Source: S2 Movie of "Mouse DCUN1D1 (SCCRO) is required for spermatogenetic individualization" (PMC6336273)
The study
DCUN1D1 is part of the E3 for neddylation, the attachment of the small protein Nedd8 to cullins, which regulates cullin-RING ubiquitin ligases. The authors made mice with a gene-trap disruption of DCUN1D1 and examined male reproduction, the testis and the sperm.

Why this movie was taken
It is part of the analysis of sperm from homozygous DCUN1D1-/- males; a companion movie (S1) shows sperm from DCUN1D1+/+ males. Sperm were released by mincing the cauda epididymis in a noncapacitating modified Whitten's medium and kept at 37°C. They were filmed live on a Zeiss Axiovert 200M widefield inverted microscope with a Photocascade 512B camera. The movie is a single greyscale transmitted-light view with no fluorescent marker described, no labels, no clock and no scale bar. It has 401 frames of 640 x 480 pixels; frame interval and pixel size are not stated. The paper does not identify the other bodies in the field.

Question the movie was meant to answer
Do spermatozoa from DCUN1D1-/- males move, how, and what do the moving and non-moving ones look like?

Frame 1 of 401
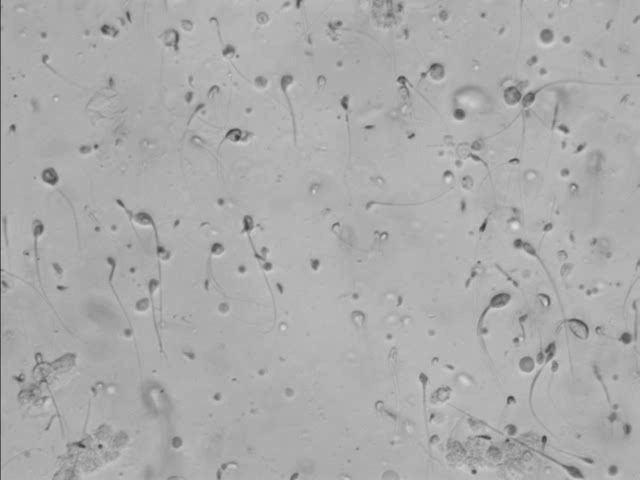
These are spermatozoa and other material released from the cauda epididymis of a DCUN1D1-/- male, the store where mouse sperm normally arrive already shaped and able to swim. A normal mouse sperm has a flat, hooked head packed with condensed DNA, a mitochondria-wrapped midpiece and a long flagellum, whose axonemal dyneins burn ATP to slide microtubules and send bends toward the tip. This medium does not capacitate, so competent cells should show basal progressive beating rather than hyperactivation. Head and tail are both built in spermatids, where cullin-RING ligases help turn over proteins; losing DCUN1D1 should weaken cullin neddylation, and the movie asks what kind of sperm result and whether they move.

The population is already strikingly mixed. Few heads show a clean hook; many are rounded, knobbed or swollen, one large oval head tapers into a thick, curved tail, and another cell seems to end in a closed loop, perhaps a folded flagellum. Near a round body, several tails converge on one head, either a multiflagellate cell or sperm stuck together. Between them lie unattached spheres, small fragments and granular clumps, possibly shed germ cells, residual cytoplasm or detached heads. Many flagella lie extended in gentle curves, but one frame cannot tell beating from stillness.

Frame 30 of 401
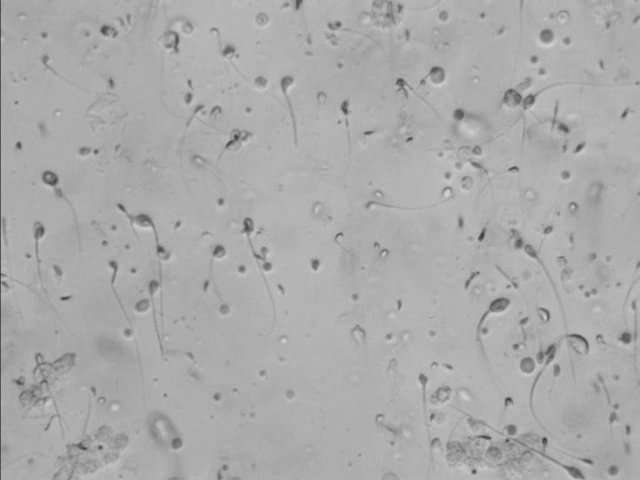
Most of these spermatozoa are not swimming: their heads stay nearly in place and their flagella hold almost the same curve throughout. The large oval-headed cell keeps its bent tail, and the several tails meeting at one head remain splayed without a travelling wave. A beating axoneme should pass through different bend phases, so repeated matching shapes suggest that dynein-driven sliding is absent or too weak to move most cells, though the unknown frame interval limits estimates of beat rate.

One cell behaves differently. A small sperm with a round, two-toned head, its tail running past a pale round body, jerks back and forth between successive frames by up to about a tenth of its head width, several times more than anchored neighbours, without getting anywhere. Feeble flagellar activity would do this; jostling of a loosely held cell is the alternative. The looped cell shifts and its loop narrows, and small bodies reorient, as drift or Brownian motion would do.

Immobile flagella could reflect faulty assembly in the spermatid, lack of ATP, cell death or sticking to the glass; stillness alone cannot separate these. Immotility is not confined to one head shape, as slender, rounded and swollen heads all stay put.

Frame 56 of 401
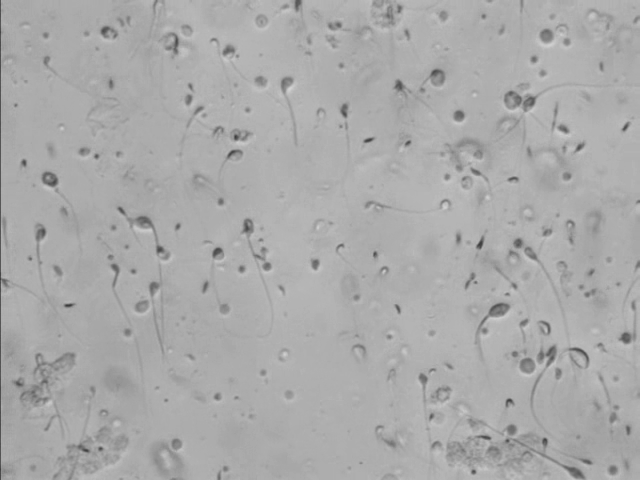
The mutant sperm population stays essentially immotile: no cell swims across the field, and the large oval-headed sperm, the splayed tails and most other flagella keep their bends, with no wave travelling along them. The sperm with the round, two-toned head still jerks to and fro between frames but makes no headway. The other displacements are slow and mostly one-way. One oval-headed sperm separates gradually from a small cluster of round bodies, its tail still gently curved, while a defocused body sinks past neighbouring sperm. This looks more like drift, settling or loosening of weak adhesion than dynein-driven thrust.

The looped cell shifts again, and its loop now looks more open than before, which favours passive tilting over active bending. One long flagellum shows more of its curved distal end, probably because the tip has come into focus.

Because free bodies move while attached sperm hold still, sticking may contribute, but it cannot by itself explain rigid tails: mouse sperm tethered by the head keep beating in other work [PMC8159377]. That leaves axonemal defects, energy failure or death unresolved.

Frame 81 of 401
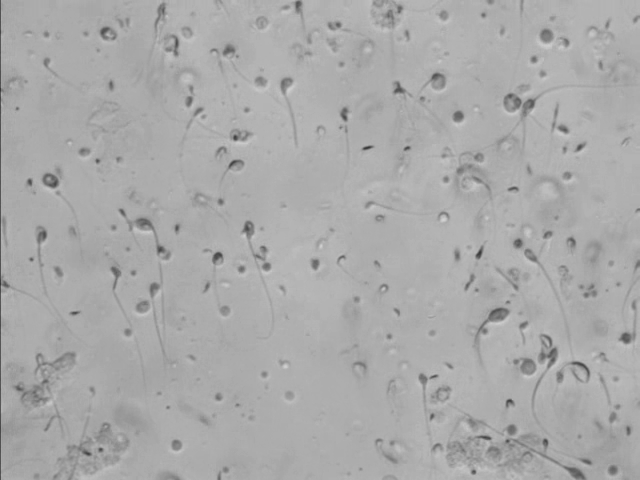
The mutant sperm still generate no visible thrust, and the surrounding fluid probably accounts for most of the movement. The oval-headed sperm leaving the round-body cluster continues the same way with its tail curve unchanged, and a small hooked body that came from farther up-current passes the cluster and closes on it. The looped cell, a smaller folded cell near it and the granular body crossing neighbouring sperm all shift in roughly that direction too. Independent swimmers should head different ways, so this shared, gradual motion points to bulk flow or settling acting on loosely held cells.

Other sperm, including the large oval-headed one and the cell with splayed tails, barely move, probably because they touch the glass. Their flagella stay set in their old curves. One long flagellum has again lost its curled tip from view, which fits a tip tilting through the focal plane better than a bend wave. Nearly all drifting and anchored cells therefore have passive tails, making adhesion a less likely main cause of immotility. The round, two-toned head, still jerking slightly in place, remains the possible exception.

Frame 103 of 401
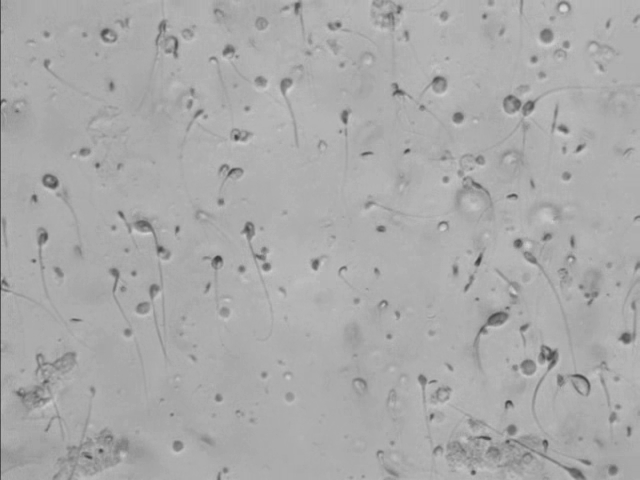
The mutant sperm remain passive, and the drift now behaves like fluid shear near a wall. Out-of-focus bodies, probably higher above the glass, travel farthest, all in roughly the same direction, while sperm lying on the glass barely shift. The defocused granular body slides past a bent sperm and uncovers a small, knobbed head; the flagellum behind it keeps its curve, so the passing body neither deforms it nor provokes a beat.

The oval-headed sperm that left the round-body cluster keeps gliding tail-first at an almost steady rate, while the hooked body, drifting about half as fast again, catches up and now lies against its head. Its tail slides past a small round body that stays put, so it is not caught there. The contact looks like a passive collision rather than active attachment.

The folded cell drifts onto two heads that lie together, and the looped cell passes a small tailed sperm, so their changing outlines come partly from overlap. The flagellum of the round, two-toned sperm has straightened while its head still jerks slightly; slow straightening fits the drag of the flow. No flagellum shows a travelling bend, which still does not separate axonemal failure from energy loss or death.

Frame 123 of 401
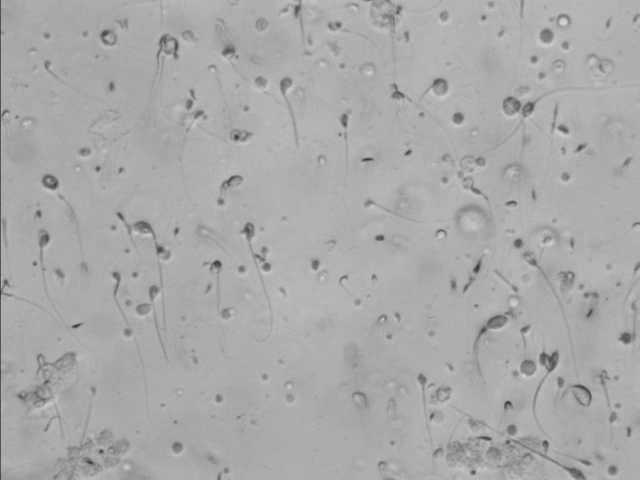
The mutant sperm are still carried rather than propelled, and one now travels tail-first. Near the top edge, a head slides gradually toward its own tail until it overlies a neighbouring looped body, its flagellum moving with it and without a wave; a beating mouse flagellum would drive the cell head-first. Many other tails also trail down-current from their heads, probably because flow aligns limp or stiff filaments held at the head. Motile sperm can face upstream too, by rheotaxis, but these do not advance.

The folded cell slides in among the two heads lying together, so its narrowing outline is overlap rather than bending. The looped cell moves clear of the small tailed sperm it had touched, and the thin strand now seen at its side is probably its own curved tail. Whether its loop is a large hollow head, a folded neck or a coil cannot be told. A defocused sphere drifts over the small knobbed head without setting off a beat, while the large oval-headed sperm stays rigid. The round, two-toned head twitches along its straight tail, reversing from one frame to the next.

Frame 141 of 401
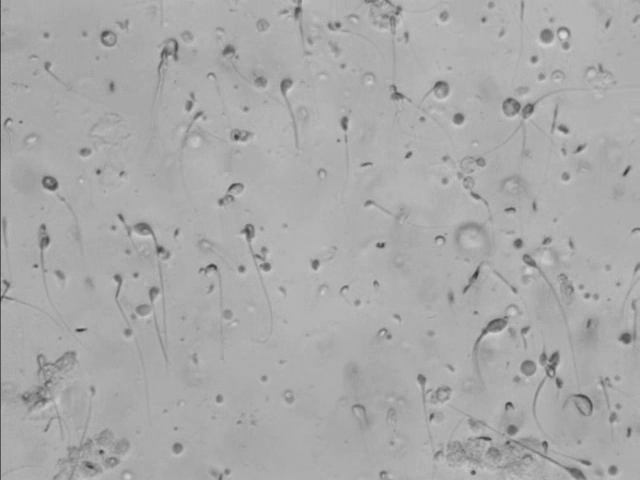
Most mutant sperm only roll, tilt or are carried, but the one twitching cell now begins to move in its own way. The sperm that showed a round, two-toned head jerks up and back between consecutive frames by more than a tenth of its head width, turns its head from a dark knob into a hook-like outline, and edges sideways across the current with its flagellum displaced. A weakly active flagellum could do this, but so could a cell swinging about a snagged tail; no bend is seen travelling along it. Mouse sperm heads are flat, so turning edge-on or broadside could also explain the new outline, and some heads I called rounded or knobbed at the start may be hooked ones seen from another angle.

Near the large oval-headed sperm, the folded cell that had drifted in among two heads emerges below them as a small loop, leaving both heads and the attached tail as they were. It is therefore a passing cell, not a folded neck.

Defocused spheres still travel farther than anchored cells. No other flagellum shows a bend or a twitch that stands out from drift.

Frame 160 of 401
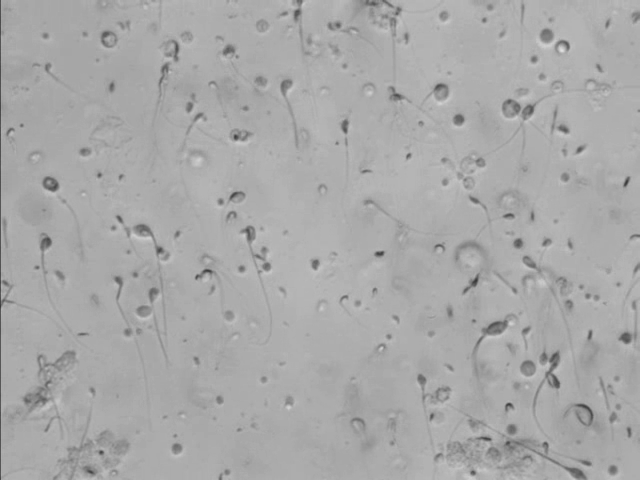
The mutant sperm still show no self-propulsion: the flagella of the large oval-headed cell and the splayed-tail cell keep their old curves while pale defocused spheres drift past a long-tailed neighbour without provoking a beat. The twitching sperm edges a little farther sideways, with small irregular steps rather than a regular beat.

Several bodies prove more complete than they looked. A short dark body near the splayed-tail cell gradually reveals a long curved filament, and a small isolated hook also shows a tail, probably because those flagella tilted into focus. So some pieces I treated as fragments or detached heads are whole sperm, and the detached fraction is easily overestimated.

Other apparent heads come apart. The hooked shape near the upper left was the tail-first sperm lying over a looped body; it now slides off as a separate tailed cell, so nothing has broken at the head–tail junction. Beside the large oval-headed cell, the small loop drifts onto a small tailed sperm next in line, and the two look like one closed body. This is overlap again, not bending, and the tail beside them stays still.

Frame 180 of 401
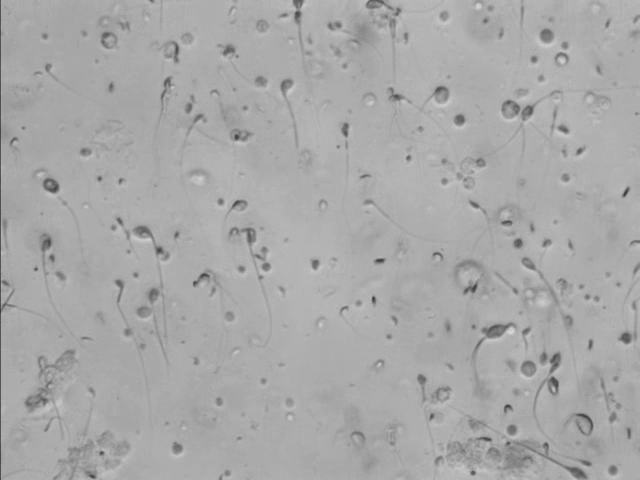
The mutant sperm still do not swim; the current turns and carries them, and the turning exposes more of their structure. One sperm below the large defocused sphere now shows a sharper, thick segment behind its head that tapers into a thinner tail, as expected for a midpiece with a mitochondrial sheath. Seen without a travelling bend, this suggests that its flagellum is not grossly truncated, though it says nothing about ATP supply or axonemal integrity.

Beside the large oval-headed sperm, the small loop begins to draw past the little tailed sperm it had covered, so the pair seems to open while the nearby tail stays set. On the large oval head, a pale sphere that has drifted down to the tip now lies against it, and with some small granules there it mimics a curved hook. Elsewhere a small hooked body drifts from an oval-headed sperm to the next head down-current, without any visible beat.

The twitching sperm goes on creeping sideways, its head leading and one step covering about a sixth of a head width. This may be feeble activity, but it does not swim away.

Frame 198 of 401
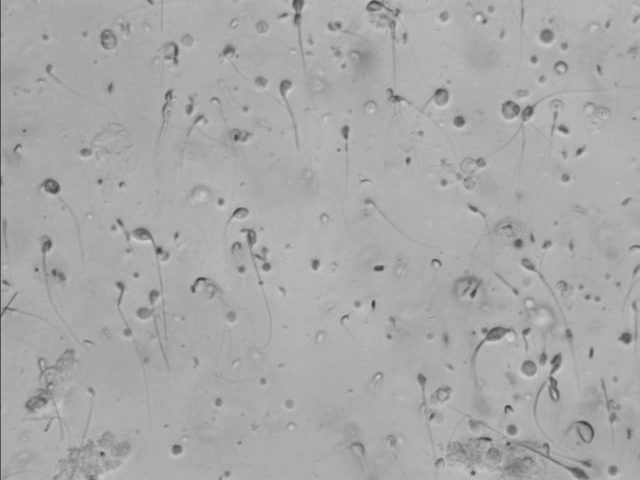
One mutant sperm twitches more strongly now, while the rest remain passive. The small sperm that has been creeping sideways shows a strongly hooked head, and head and nearby tail shift together in uneven, frame-to-frame jerks as it moves on head-first. Small free bodies drifting nearby jitter less, so weak flagellar activity is likelier than thermal jostling, although flow tugging on a snagged tail is not excluded. It produces no regular wave and hardly any progress.

Elsewhere drift uncovers cells that do not swim. A small round-headed body slides off one arm of the splayed-tail cell, leaving that flagellum as one smooth arc running far past the cell. This tail is long rather than stunted yet carries no bend wave, so gross shortening cannot explain this cell's stillness. Beside the large curved-tail sperm, the apparent figure of eight is the small loop drawing away from the little tailed sperm it had covered. Near the lower edge, two bodies that looked like pale loops or smudges now show hooked heads with faint tails.

The large defocused sphere drifts over two dark bars that move much less than it does, so they are probably separate cells or fragments rather than its contents.

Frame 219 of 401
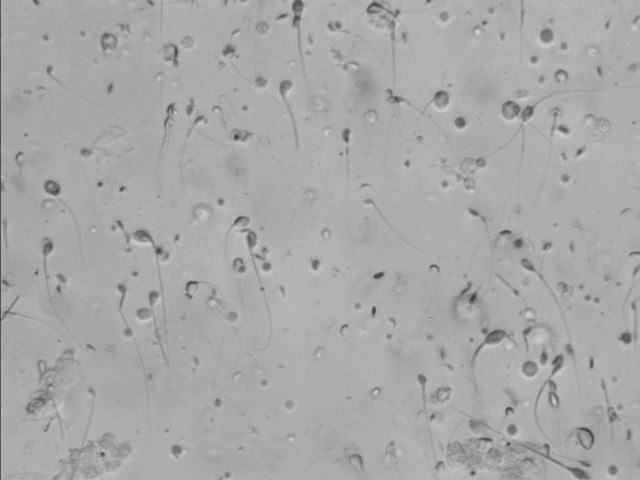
One sperm keeps twitching while the others only drift. Around frame 200 its hooked head jerks down and back between consecutive frames by about a fifth of a head width, and its tail follows; by now it has moved more than two head widths sideways since its tail was straight, while neighbours go down-current or slightly the other way. Its tail is drawn into a new arch behind it. This is the clearest possible sign of flagellar activity so far, but no wave travels along the tail, and swinging about a snagged tail may explain the path.

One curved-tail, oval-headed sperm is carried until its head reaches its neighbour's, with no wave along either flagellum. The small hooked body beside that neighbour slides over a fixed round dot, which makes it look like a closed loop.

The large defocused sphere slides ahead of the dark bars. Above them, the granular body beside a small round body gives way to a sharply curved, hook-like head, apparently continuous with a faint arcing filament, so gross head rounding is probably not required for immotility.

The figure of eight comes apart as its two members separate. The cause of the immotility remains unresolved.

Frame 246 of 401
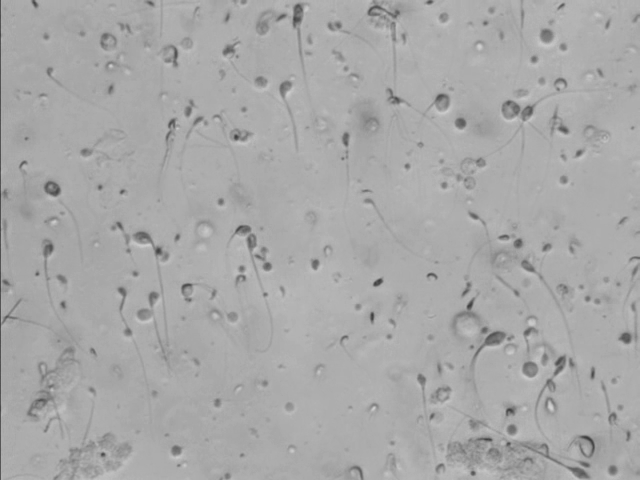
Most mutant sperm are still carried by the current, which reveals that another ambiguous body is a tailed cell. The small hooked body beneath the two touching heads slides off the round dot it had covered and shows a faint flagellum trailing. Nearer the top, another hooked sperm drifts down with its tail behind it. A flagellum is thus present in these cells too, yet none shows a travelling bend.

The twitching sperm still jerks between frames, now reversing more than it advances, with its tail held in an arch. Its sideways creep has slowed, as though the tail is held while the head is tugged or weakly driven.

The large defocused sphere moves clear of the two dark bars, and one now tapers to a point, as a narrow or edge-on sperm head might, though no tail is clear. The oval head beside its neighbour is carried farther against it while both tails stay curved, suggesting passive contact. The large oval-headed sperm remains rigid, so the cause of immotility is still open.

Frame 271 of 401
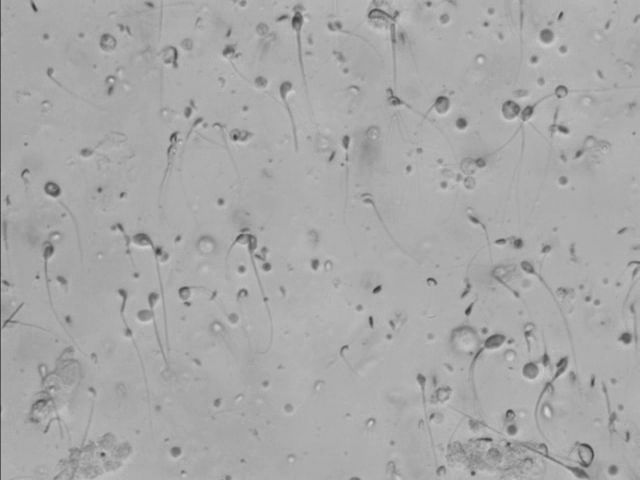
The mutant sperm remain passive, even where drifting bodies touch them. A small round body settles onto the long arm of the splayed-tail cell, whose flagellum keeps its smooth arc and shows no bend wave. The large defocused sphere reaches the neck of the large oval-headed sperm, and that tail stays set too. Contact therefore neither triggers a beat nor visibly bends these tails. The twitching sperm keeps its arched tail and makes only small irregular jerks.

Where two heads touch, the oval one is carried onto its neighbour's side and partly covers it, keeping its own outline and tail curve. Behind it, it uncovers a narrow crescent that had seemed part of the neighbour's head but has stayed in place as a separate body, perhaps a flat head seen edge-on. The hooked sperm beneath them keeps sliding down-current, its tail trailing.

The large oval head and another nearby now show paler centres with dark rims. Because both change together, a small focus shift is likelier than chromatin decondensing. Axonemal failure, energy loss and death remain unseparated.

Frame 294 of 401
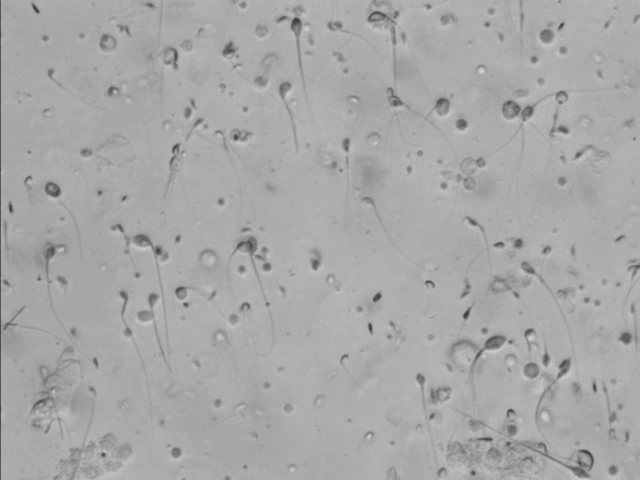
The mutant sperm still do not swim, and overlap continues to change their apparent shape. Where two heads touch, the oval one is carried farther across its neighbour, and the doubled thickness looks like one rounder, darker head while both tails keep their curves. The hooked sperm below slides farther down-current and its head now looks more compact.

The exception is the twitching sperm: around frames 285 to 294 its round head jumps to and fro by up to about a quarter of its width, its tail shifting with it, yet it hardly advances. Small free bodies move less abruptly, so feeble dynein activity is plausible, but no bend travels down the tail.

Near the top edge, a drop-shaped head on a thick stalk, set at a sharp angle to a straight tail, reads as a closed ring against a fixed granular clump behind it. It could be a sperm folded at the neck or two cells overlapping.

Amid the sperm above the large oval-headed cell, an angular body that seemed joined to a thick, straight segment becomes a rounded granular mass. Overlap probably made the two look like one abnormal cell. The large sphere remains against the large oval-headed sperm, whose flagellum shows no bend wave.

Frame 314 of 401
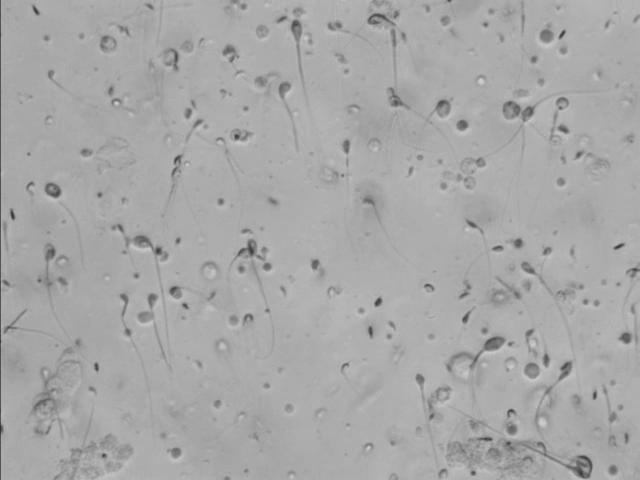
The mutant sperm still do not swim, and drift now separates bodies I could have mistaken for parts of them. At the left, the projection beside one sperm's head moves away as a separate round body, leaving a smooth oval head on a tail that keeps its curve. Where two heads touch, the oval one passes lower over its neighbour, so two outlines can be told apart again, each with its own flagellum.

The twitching sperm turns its round head and pays out its tail, which changes from an arch toward a nearly straight line, with small jerks on the way. Slow straightening like this could come from the flow or from a weakly active flagellum; it is not a beat.

Above the large oval-headed cell, the granular mass shifts and a thick, straight rod reappears, seemingly continuous with a faint curved tail, perhaps a straight midpiece with its head at the end. The large loop at the lower right is carried onto the head of a sperm lying along the bottom, so the thick stalk that seems to belong to it is that cell's. A defocused body reaches a hooked sperm without provoking a beat. None of this distinguishes a faulty axoneme from energy loss or death.

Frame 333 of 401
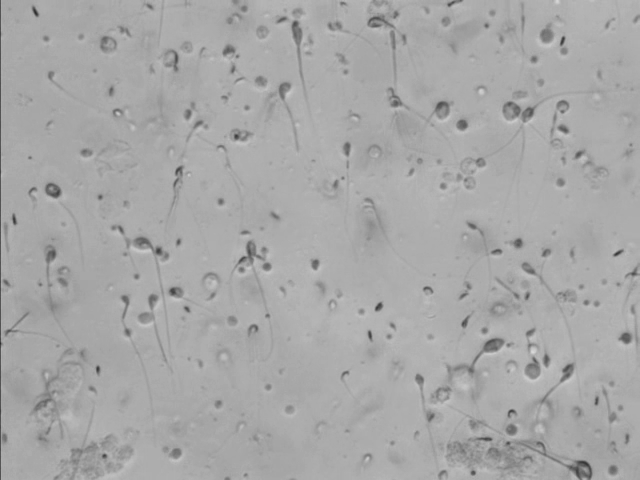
The mutant sperm remain non-propulsive, and the drifting shadows now help show that the blur beside some tails is not beating. A dark, defocused haze slides off the head of the long-tailed sperm near mid-field and down alongside its flagellum, uncovering a pale, banded head; a fainter haze passes the neck of a hook-headed sperm nearer the top. A beating flagellum can blur into a fan, but that fan should stay attached to its cell. These hazes travel down-current while the tails keep their curves, so they are probably bodies above the focal plane.

The hooked sperm below the touching heads moves farther down, its arched head opening toward the trailing tail. Above it, the oval head has nearly cleared its neighbour's and lies over the neck and a fixed round dot, its tail curve unchanged. The twitching sperm has turned broadside, an oval head on a nearly straight tail, and its jerks have weakened.

The large sphere slips slightly along the neck of the large oval-headed sperm without bending it, suggesting weak contact. The splayed-tail cell is unchanged, and the cause of immotility remains open.

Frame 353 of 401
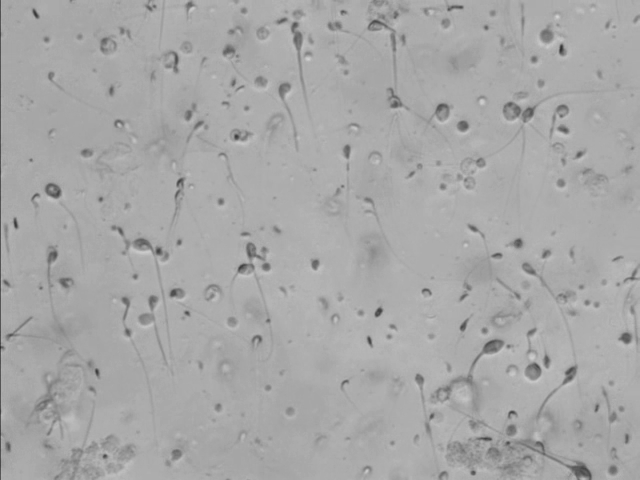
The mutant sperm still do not swim, and the current is now resolving some vague drifting bodies. The haze passing the hook-headed sperm near the top moves farther down and sharpens into a pale, narrow loop, while that sperm's tail holds its curve. This supports the view that the haze was a separate body nearing the focal plane, not a beating flagellum. Above the large oval-headed cell, a defocused ring likewise stretches gradually into a folded loop, as a coiled tail or collapsed cell would when turning.

The oval-headed sperm slides clear of its neighbour's head and lies against that cell's tail as a plain oval again. Its outline scarcely changed during the whole crossing, so overlap alone made the composite shapes. A round body near the upper left now appears joined to a faint filament, so it too may be a tailed sperm.

The large sphere slips farther along the large oval-headed sperm's tail without bending it. The twitching sperm makes only small movements, with its tail still nearly straight. No travelling wave appears; the cause of immotility remains open.

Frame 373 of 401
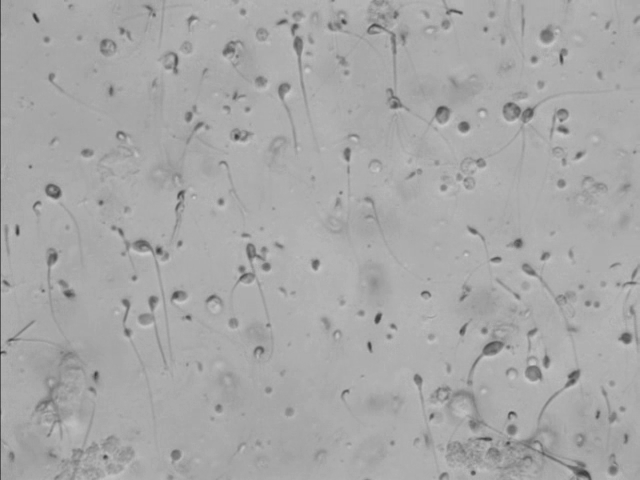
The mutant sperm still do not swim, and drift goes on separating cells that had overlapped. The oval-headed sperm moves on below the neighbour it had crossed, its outline and tail curve intact. Near the top edge, the drop-shaped head also creeps down-current, clear of the granular clump behind it, and its stalk now meets the straight tail at a sharp angle. That fits a sperm bent at the neck, though two cells end to end are possible. Neither sends a bend down a tail.

The twitching sperm does change shape: the part of its tail next to the head swings to leave from the other end of the oval head and starts to curve the opposite way. This is slow, spread over tens of frames, so a head turning on its tail explains it at least as well as weak bending.

Looser bodies keep travelling. The folded loop drifts down to the large oval head, and the sphere slips farther from that cell's neck, leaving its tail curve unchanged; contact is therefore probably weak. The hooked sperm that has gone farther down-current moves on and its arch nearly closes. A defocused haze leaves a small dark head, exposing a faint, still, curved filament beside it. The cause of immotility remains open.

